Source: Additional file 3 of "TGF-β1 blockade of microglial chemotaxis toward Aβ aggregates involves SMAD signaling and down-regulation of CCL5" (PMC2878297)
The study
The authors use cultured BV-2 cells, a mouse microglial line, to test whether the signalling protein TGF-β1 affects how microglia move in response to aggregates of amyloid-β (Aβ), the peptide of Alzheimer's plaques. They compare four conditions by time-lapse: untreated, Aβ, TGF-β1, and TGF-β1 plus Aβ.

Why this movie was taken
By its caption it is the TGF-β1 condition without Aβ, a comparison for the Aβ movies. The main text lists the conditions in a different order from the captions, so the identification is not fully certain. Single panel, greyscale transmitted light (phase-contrast appearance); no fluorescent marker is visible. The TGF-β1 dose for this movie is not stated (10 ng/ml in the related figure). The methods imply about 3 min between recorded frames; the file contains repeated frames. No clock or scale bar is printed.

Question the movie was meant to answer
How do BV-2 cells move when given TGF-β1 alone, in terms of shape, direction, speed and their arrangement relative to one another?

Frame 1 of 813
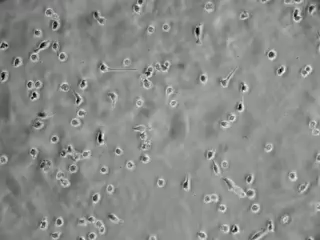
BV-2 cells are an immortalised mouse microglial line, standing in here for the brain's resident macrophages. Such cells crawl individually: actin polymerisation pushes a front forward, new adhesions grip the substrate, and myosin contraction pulls in the rear. TGF-β1 binds paired receptor kinases on the cell surface that signal through Smad2/3 to transcription, and in other cell types also through faster routes to Rho-family GTPases and the cytoskeleton. A uniformly dissolved factor offers no direction, so this movie, probably TGF-β1 without Aβ, asks whether it alters motility or shape when there is no plaque-like target.

At the start most cells are compact and round with strong phase halos, so they are thick and weakly spread, as is common in this loosely adherent line; some may be preparing to divide or be dying, which one frame cannot settle. A minority have polarised into spindles or teardrops with a tapered process, and one holds a thin, straight process several cell bodies long, either an exploratory extension or a tail still stuck behind it. Their long axes point in different directions, giving no sign of a shared cue. The cells are scattered singly, in pairs (perhaps recent daughters) and in small clumps, leaving ample free substrate for crawling.

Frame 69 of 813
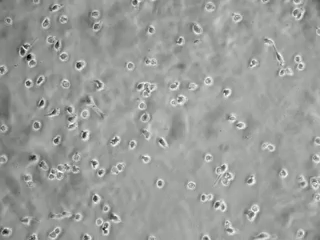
The BV-2 cells are crawling independently and some are dividing. At right, a compact round cell becomes two equal cells within one recorded interval near the start, and later a second round cell, alone and almost motionless until then, does the same with no neighbour near enough to have joined it. Rounding up for mitosis is one reason a cell may hold still.

The first pair of sisters moves apart and is now joined by a thin stretched strand, probably an unsevered division bridge, though lingering adhesion could look the same. Two other cells, already linked by a strand at the start, separate.

Elsewhere cells switch between a compact round form and a brief polarised one. Some have moved many body lengths while others, such as the isolated round cell at lower centre, have barely shifted. Neighbours head in different directions with no common drift, as expected if dissolved TGF-β1 gives no directional cue, although random motility without any factor would look the same.

The long straight process fades and vanishes as its cell body moves off on the side away from it. That favours a stuck tail over an exploratory extension: probably rear adhesions gave way and actomyosin pulled it in. The lower-left clump keeps reshuffling without growing into an aggregate.

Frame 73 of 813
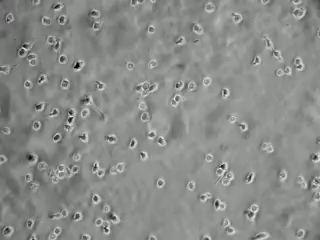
The BV-2 cells are remodelling their shape faster than they are relocating: over this single recorded interval most bodies shift by about a cell diameter or less, while tails and contacts change visibly. Left of centre, one cell's broad trailing extension narrows, its far tip staying in place while the body hardly moves. Cytoplasm is probably draining back into the body while distal adhesions still hold, a stage before the tail release inferred earlier. Near the lower-left edge, a tapered cell has become compact, so polarity can be lost within minutes.

The stretched sisters at upper right have not separated; their bodies are closer and the link is shorter. Because they come from one division, the link is most likely their intercellular bridge, shortened by elastic recoil, contraction or each cell crawling inward. Elsewhere, two neighbours come into contact while the lower-left clump still rearranges. Directions remain mixed, with no sign of a shared target.

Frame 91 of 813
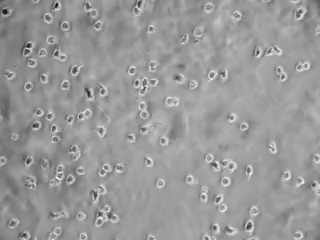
The left-of-centre BV-2 cell is drawing its trailing process out under load. The strand thins and fades first near the body while the distal part stays visible at an almost fixed tip, and the body edges away until it lies about three cell diameters from that tip. Adhesions at the tip are evidently outlasting the thinning membrane; whether the link has parted or is only too fine to see cannot yet be told. The cell just beside it now stretches a curved tail as its body moves off, so rear adhesion is again lagging behind contraction.

Contacts form and break on the same timescale. A nearby stack of cells swings into a file, joins a round neighbour, then breaks into single cells and pairs; the lower-left clump loosens too. The stretched upper-right sisters close until their bodies touch, so their link shortens into reunion rather than final separation. Directions remain mixed and the isolated lower-centre cell barely moves, suggesting individual motility with weak cohesion, not collective recruitment.

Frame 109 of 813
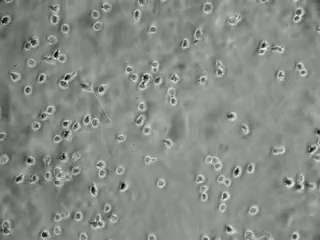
The left-of-centre BV-2 cell is still tethered to its old adhesion site. As its flattened body edges away, the faint strand becomes visible again as a straight line running back toward it, while the far tip stays put, so the link had thinned below visibility rather than parted. Firm distal adhesion plus pull from the moving body would hold it taut, although cytoplasm flowing back in could also make it easier to see. Its neighbour behaves differently: the curved tail soon retracts, and the compacted cell meets the tethered one and then moves apart, so rear release varies from cell to cell.

In the lower right, a round cell that had been holding still divides: it turns pale and granular, then resolves into two cells of similar size within a few recorded frames, with its neighbours still accounted for.

Contacts remain exchangeable. The upper-right sisters' reunion was only temporary: they separate, touch by a thin link, and then one docks against a third cell. The lower-left clump reshuffles without clear growth, and the isolated lower-centre cell stays put. Motility is still uncoordinated, and nothing here assigns it to TGF-β1.

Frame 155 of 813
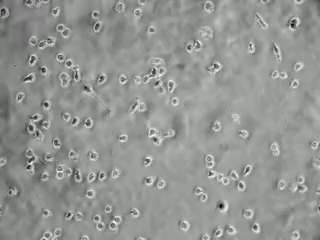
The BV-2 cells now split more clearly into fast-changing round crawlers and a few that hold a shape. At upper right, where the exchanging pair met its neighbour, two cells have lengthened into spindles and kept that form through much of the interval, so polarity here outlasts the brief episodes seen before. Stronger front-rear organisation or extra adhesion could explain it. Elsewhere a few cells lie broad and granular: probably spread, though early damage is possible.

The left-of-centre tethered cell still has not released. Its strand faded and returned, while the far tip crept about a cell diameter toward the nearly stationary body and the strand's base thickened. This amends my view of a fixed anchor: distal adhesions are probably slipping or turning over as contraction reels the tail in.

The lower-left clump has loosened, some cells lying in a spaced file, and another thin process has appeared at its edge. The isolated lower-centre cell remains in place although a neighbour has arrived beside it, so there is still no general recruitment.

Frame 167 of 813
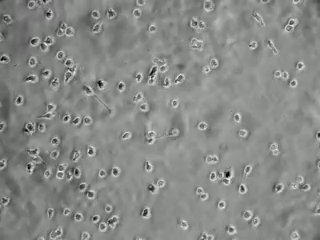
The BV-2 cells are drawing out tethers at weakly separating contacts while the older tail stays under load. Near the centre, one cell backs away from two companions and its broad bridge stretches progressively into a thin strand. Adhesion to those cells, or to the substrate beneath them, is probably outlasting the pull of the moving body. The left-of-centre tethered cell has paused: its far tip no longer creeps inward, its strand is straight and ends in a small flared foot, and its body tapers along that axis. This fits a renewed distal grip holding against contraction.

The broad, granular state looks reversible, weakening my earlier suggestion of damage. At upper centre, one such form resolves into two compact bodies while the pair below merges into a similar broad outline. Flattening and overlap explain both changes most simply, though division could explain the first. The upper-right spindles stay elongated but advance less than a body length, so lasting polarity does not mean fast travel. Directions remain mixed.

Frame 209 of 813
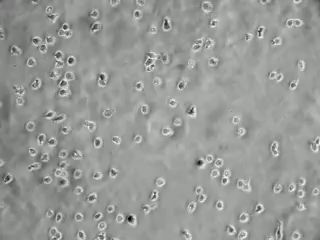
The left-of-centre BV-2 cell ends its long tethered phase by moving to its anchor rather than releasing it. Its body first compacts while the straight strand holds. Then, within one recorded interval, the body leaves its place and appears elongated at the flared foot, just over two body diameters away, with the strand gone and nothing left at the old site. It rounds up there, granular, and stays. No other cell lay close enough to have taken that position, so this is very probably the same cell. Actomyosin tension along the strand probably pulled the body forward once its own adhesions gave way. A process can therefore trail at one time and serve as the grip for translocation later.

The central bridge is also lost, and its outer cell rounds up close by, so that contact was temporary. The upper-right spindles shorten into compact or irregular forms, showing that their longer-lasting polarity was reversible too, while a new spindle appears at the lower-right edge. The isolated lower-centre cell remains in place as its neighbour moves off. Motility still looks individual, with no common direction.

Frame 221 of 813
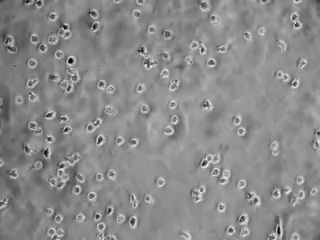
The BV-2 cells are crawling in short steps, polarising only while they advance. Just right of centre, one compact cell elongates along its path, then gathers into an irregular body nearly two diameters away. This fits forward protrusion followed by actomyosin contraction of the rear. At left, another cell spreads into a crescent, then compacts and docks beside a round neighbour; the curved edge may be a broad lamella, though a one-sided halo could exaggerate it.

Contacts turn over just as fast. At lower right, a tapered cell leaves its round partner and joins a different neighbour, its earlier process pointing away from the direction of travel. Two elongated forms at left resolve into paired bodies; unstacking seems likelier than division, as neither clearly rounded up first.

Not every cell is cycling: the lower-right spindle keeps its shape and the isolated lower-centre cell stays put. Directions remain mixed.

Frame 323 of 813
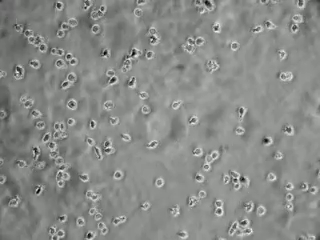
The BV-2 cells combine limited travel with near-constant rearrangement of contacts. In the sparse central field, two close cells diverge by only about two body diameters each, while two others nearby end almost where they began. The isolated lower-centre cell is therefore less exceptional than my earlier notes implied. To their right, one cell moves off from its partner, returns, then stretches a taper toward it, so contact can be re-established without the pair travelling far.

In the crowded left, cells reshuffle faster: the lower-left clump loosens and re-forms as an irregular file. The upper-centre group first flattens into a broad outline, then draws out into a file and shortens. Weak adhesion plus independent crawling would explain this; following along neighbours' tracks is possible but not shown. A left-hand pair stays almost side by side for most of the interval, so some contacts last. Directions remain mixed, and these local files show no convergence on a shared target.

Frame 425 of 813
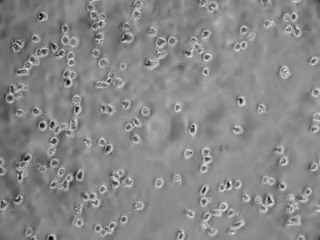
The BV-2 cells on the crowded left now form files that outlast the brief contacts seen earlier. A compact upper-left cluster draws out into a slanting line led by an elongated cell. Below it, a loose group becomes a curved row that holds through the later part of the interval while individual bodies still change shape. A looser arc of cells appears at lower right. Cell-cell adhesion, following a neighbour's deposited track, or shared secreted cues could each favour end-to-end contact; the movie cannot separate these or attribute them to TGF-β1.

Above the curved row, a large round cell that had stayed nearly still most likely divides. It turns pale and granular, shows two cores inside one halo, and over the next few recordings becomes two touching bodies that lengthen until they close the gap to the row. The cells just above it stay accounted for and none arrives, so a joining neighbour is much less likely. Sisters that stay in contact can thus extend a file without any recruitment.

The isolated lower-centre cell stays put as neighbours pass close without staying. Cohesion is therefore local and more durable than I described, but there is still no shared direction of travel.

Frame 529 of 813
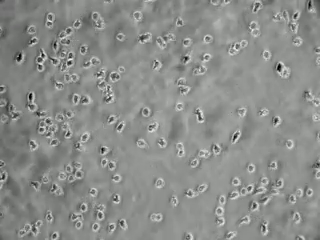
The BV-2 cells on the crowded left break up their files and regroup nearby, so I overstated those files' durability: local crowding persists while individual contacts turn over. Early on, the curved row opens and the slanting line scatters. A dense knot then gathers near the upper left and loosens again, while a compact cluster forms close to where the row had been. Weak adhesion between independently crawling cells could produce this, though local secreted cues remain possible. The lower-right arc likewise reorganises into a short column and a slanting band.

Not every cell joins in. The isolated lower-centre cell and another round cell above and left of it hold position throughout as others rearrange. That rules out bulk drift; they may lack stable polarity, adhere tightly, or be rounded up before a division.

At upper right, a large granular cell becomes lobed and rounds up in place. A smaller neighbour then moves up beside it and overlaps it, and the interval ends with a dark elongated body beside a paler one. Because that arrival is visible, overlap explains the pair better than division of the large cell.

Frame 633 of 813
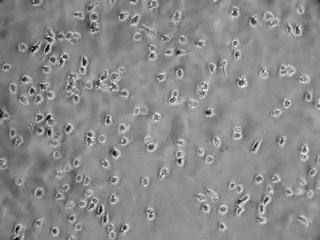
The BV-2 cells are dividing as well as rearranging. The round cell above and left of the isolated lower-centre cell, fixed in place until now, turns granular, shows two cores in one halo and becomes two equal cells that stay side by side. Soon after, a large round cell at upper left dims and splits in the same way, leaving a doublet. Neither had a neighbour close enough to have joined it, so these still, round cells had probably rounded up for mitosis, and at least some persistent pairs are sisters rather than partners that met by crawling.

Other groups are temporary. Early on, an upper-left knot lines up into columns and an arc of cells below it tightens into a rosette. Short files then appear near the upper centre and centre, but most soon break into pairs and singles while a new group gathers on the left. Local following or brief adhesion could produce these files.

The isolated lower-centre cell creeps steadily by about one body diameter and becomes teardrop-shaped, which makes poor health or permanent arrest less likely. At upper right, the dark body leaves while the large granular cell remains and spreads again, favouring a passing neighbour over division. Scattered spindles still point in different directions.

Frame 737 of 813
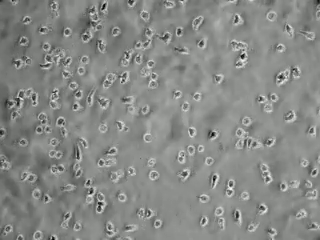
The BV-2 cells keep regrouping rather than building an aggregate: the left-hand knots loosen into pairs and singles, while late in the interval a short file gathers right of centre, where cells had been sparse, and a chain forms at upper right. On the left, several spindles briefly lie side by side in a ladder and then compact, so transient alignment is not only end-to-end. Independent crawling with weak adhesion remains the simplest explanation, though local secreted cues are possible.

The steadiest contacts are between sisters. The upper-left doublet left by the recent division persists almost throughout, its bodies parting slightly only by the end, and the divided pair above and left of the lower-centre cell also stays side by side for nearly as long. Slow movement soon after division, lingering adhesion or an uncut bridge would each keep them together.

The lower-centre teardrop cell rounds up, moves about one body diameter early, then stops, so its polarity was temporary. The large upper-right cell repeatedly changes outline but remains large as a neighbour settles beside it, again favouring arrival over division. No common direction emerges.

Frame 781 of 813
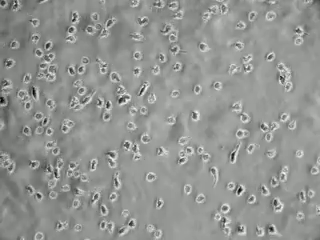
The BV-2 cells keep uncoupling changes of shape from travel. At left, a spindle's long tail shortens gradually over most of the interval while its body scarcely moves, so it retracts by slow contraction or loss of distal grip rather than by snapping. Right of centre, a tailed cell becomes three-cornered and then tailed again in the same place, probably by testing and withdrawing protrusions without its adhesions committing to one direction.

Contacts turn over as before. The right-of-centre file scatters, leaving one new spindle nearby, and two tapered cells near the upper-right corner become compact and stack together. A slanting upper-centre file forms and loosens, but a thin process from its end cell stays put, so that grip outlasts the file.

At upper right, the neighbour beside the large cell climbs over it and the two darken into one mass, from which a dark body then emerges on the opposite side. It rejoins as another cell comes up from below, leaving a column of several bodies. These arrivals are visible, so crawling and overlap explain the column without division; whether the large body itself is one cell or a tight group is still unclear. There is still no common direction.

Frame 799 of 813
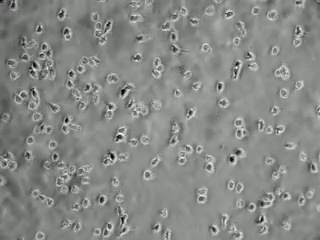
The BV-2 cells are trading long, polarised shapes for compact ones at several sites while others polarise afresh. Right of centre, the large spindle holds its tail for more than half the interval, then loses it within a single recorded interval and becomes a compact body nearly in place, soon dark beside a neighbour. The tailed cell below it draws its tail in over several recordings and shifts about a body length to join another cell. At left, a third long tail disappears about when the spindle's does. Loss of distal grip followed by actomyosin retraction fits all three; the abrupt cases suggest sudden release and the slower one steady reeling in. With only three cells, the near-coincidence need not mean a shared trigger.

Meanwhile a left-hand round cell darkens, elongates and becomes a teardrop with little travel, and a new spindle forms above right of centre.

Adhesion varies between cells: the upper-centre thin process stays anchored throughout, and a left-hand trio remains together. The upper-right column comes apart as its dark cell and a smaller one move off below, leaving a broad lobed body, as expected if passing cells had overlapped it. Directions remain mixed.

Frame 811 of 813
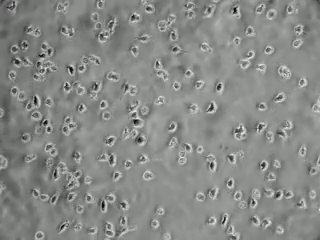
The BV-2 cells are using thin processes in opposite ways. The left-hand teardrop holds its shape for most of the interval, then its body shifts about one diameter into the place of its tapered tip and compacts there. This resembles the earlier tethered cell and again suggests that a gripped "tail" can become the front once actomyosin pulls the body in. Near the centre, an oval cell instead edges away and leaves a faint straight strand reaching back toward its old position, as expected if rear adhesion lags. The upper-centre process, long anchored, finally shortens while its body stays put.

The lower-left clump fans into elongated cells and then opens up, while the nearby three-cell file spreads apart; the left-hand trio stays together. The upper-right lobed group contracts into a granular oval, so cluster versus single cell remains unsettled.

The isolated lower-centre cell holds position. Near the movie's end, motility is still individual, with local, mostly transient contacts and no shared direction; an effect of TGF-β1 cannot be judged from this movie alone.

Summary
BV-2 cells crawl individually and divide as they do so. Known motility machinery would drive crawling through actin protrusion, adhesion and myosin contraction, although this unlabelled movie shows only the shape changes. Each recording is held for about three file frames, so at the implied 3 min interval one file frame is roughly a minute and the movie lasts about 13.5 h.

At frame 1, round cells are mixed with spindles and long-tailed cells. By frames 109–221 most are compact, elongating briefly as they advance. One cell stays tethered from about frame 73 to 179, then crosses to its own anchor within one recorded interval by 183. So a "tail" can also serve as a grip for later travel.

Most contacts form and break throughout. Files and knots appear by frames 323–425, scatter and regroup by 529–633, and never build one growing aggregate. Round, still cells become two near frames 8, 56, 105, 385–397, 541–561 and 567–571, and several of these sister pairs stay together far longer than pairs that met by crawling. By frame 811 the field is more crowded and many cells look irregular. Independent crawling with weak adhesion, plus division, explains most of this.

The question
The movie largely answers the descriptive question. Shape is mostly compact, with reversible spindles and occasional long tails (frames 1, 109, 221, 811). Direction is mixed: tracked displacements cancel almost completely, with no shared target or drift. Speed is modest and varied: over about 30 min the typical net displacement is somewhat under one body diameter, and a tenth of cells exceed about two. Without a scale bar these cannot be converted to micrometres, and swapped identities in crowds make them approximate. Close pairs stay about as common as chance predicts from start to end, whereas in the paper's Aβ movie they rise from 1.2 to over 2 times chance and in the TGF-β1 plus Aβ movie to about 1.6. So this condition shows no Aβ-like clustering. In the untreated movie cells are also unaggregated and at least as mobile, so no stimulation of movement by TGF-β1 is evident here. One field per condition, different optics and a slightly uncertain condition label prevent a firm claim.

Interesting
1. A gripped tail may become the front (frames 179–183, similarly before 811). This could be stored tension reversing polarity once the body's adhesions fail. Confidence is fairly good for the first event, lower for the mechanism. Faster imaging with labelled paxillin and F-actin, plus myosin inhibition, would test it.

2. Detected cells rise about 1.6-fold here, from roughly 84 to 133, against about 1.1-fold in the untreated movie. Visible divisions contribute, and the rise holds away from the edges, but settling or immigration could add to it. In other cells TGF-β often promotes quiescence (PMC11201862), so faster growth would be unexpected. Confidence is high for the crowding, low for a TGF-β1 effect from single fields. Nuclear-labelled lineage tracking with and without TGF-β1 would separate these.

3. Long-tailed and spindle cells seem commoner at frame 1 than at 109–221, and irregular shapes are commoner later. This could reflect adaptation to TGF-β1, recovery from handling, or crowding. Confidence is low to moderate. Blinded shape scoring against vehicle controls at matched densities, with and without a TGF-β receptor inhibitor, would test it.

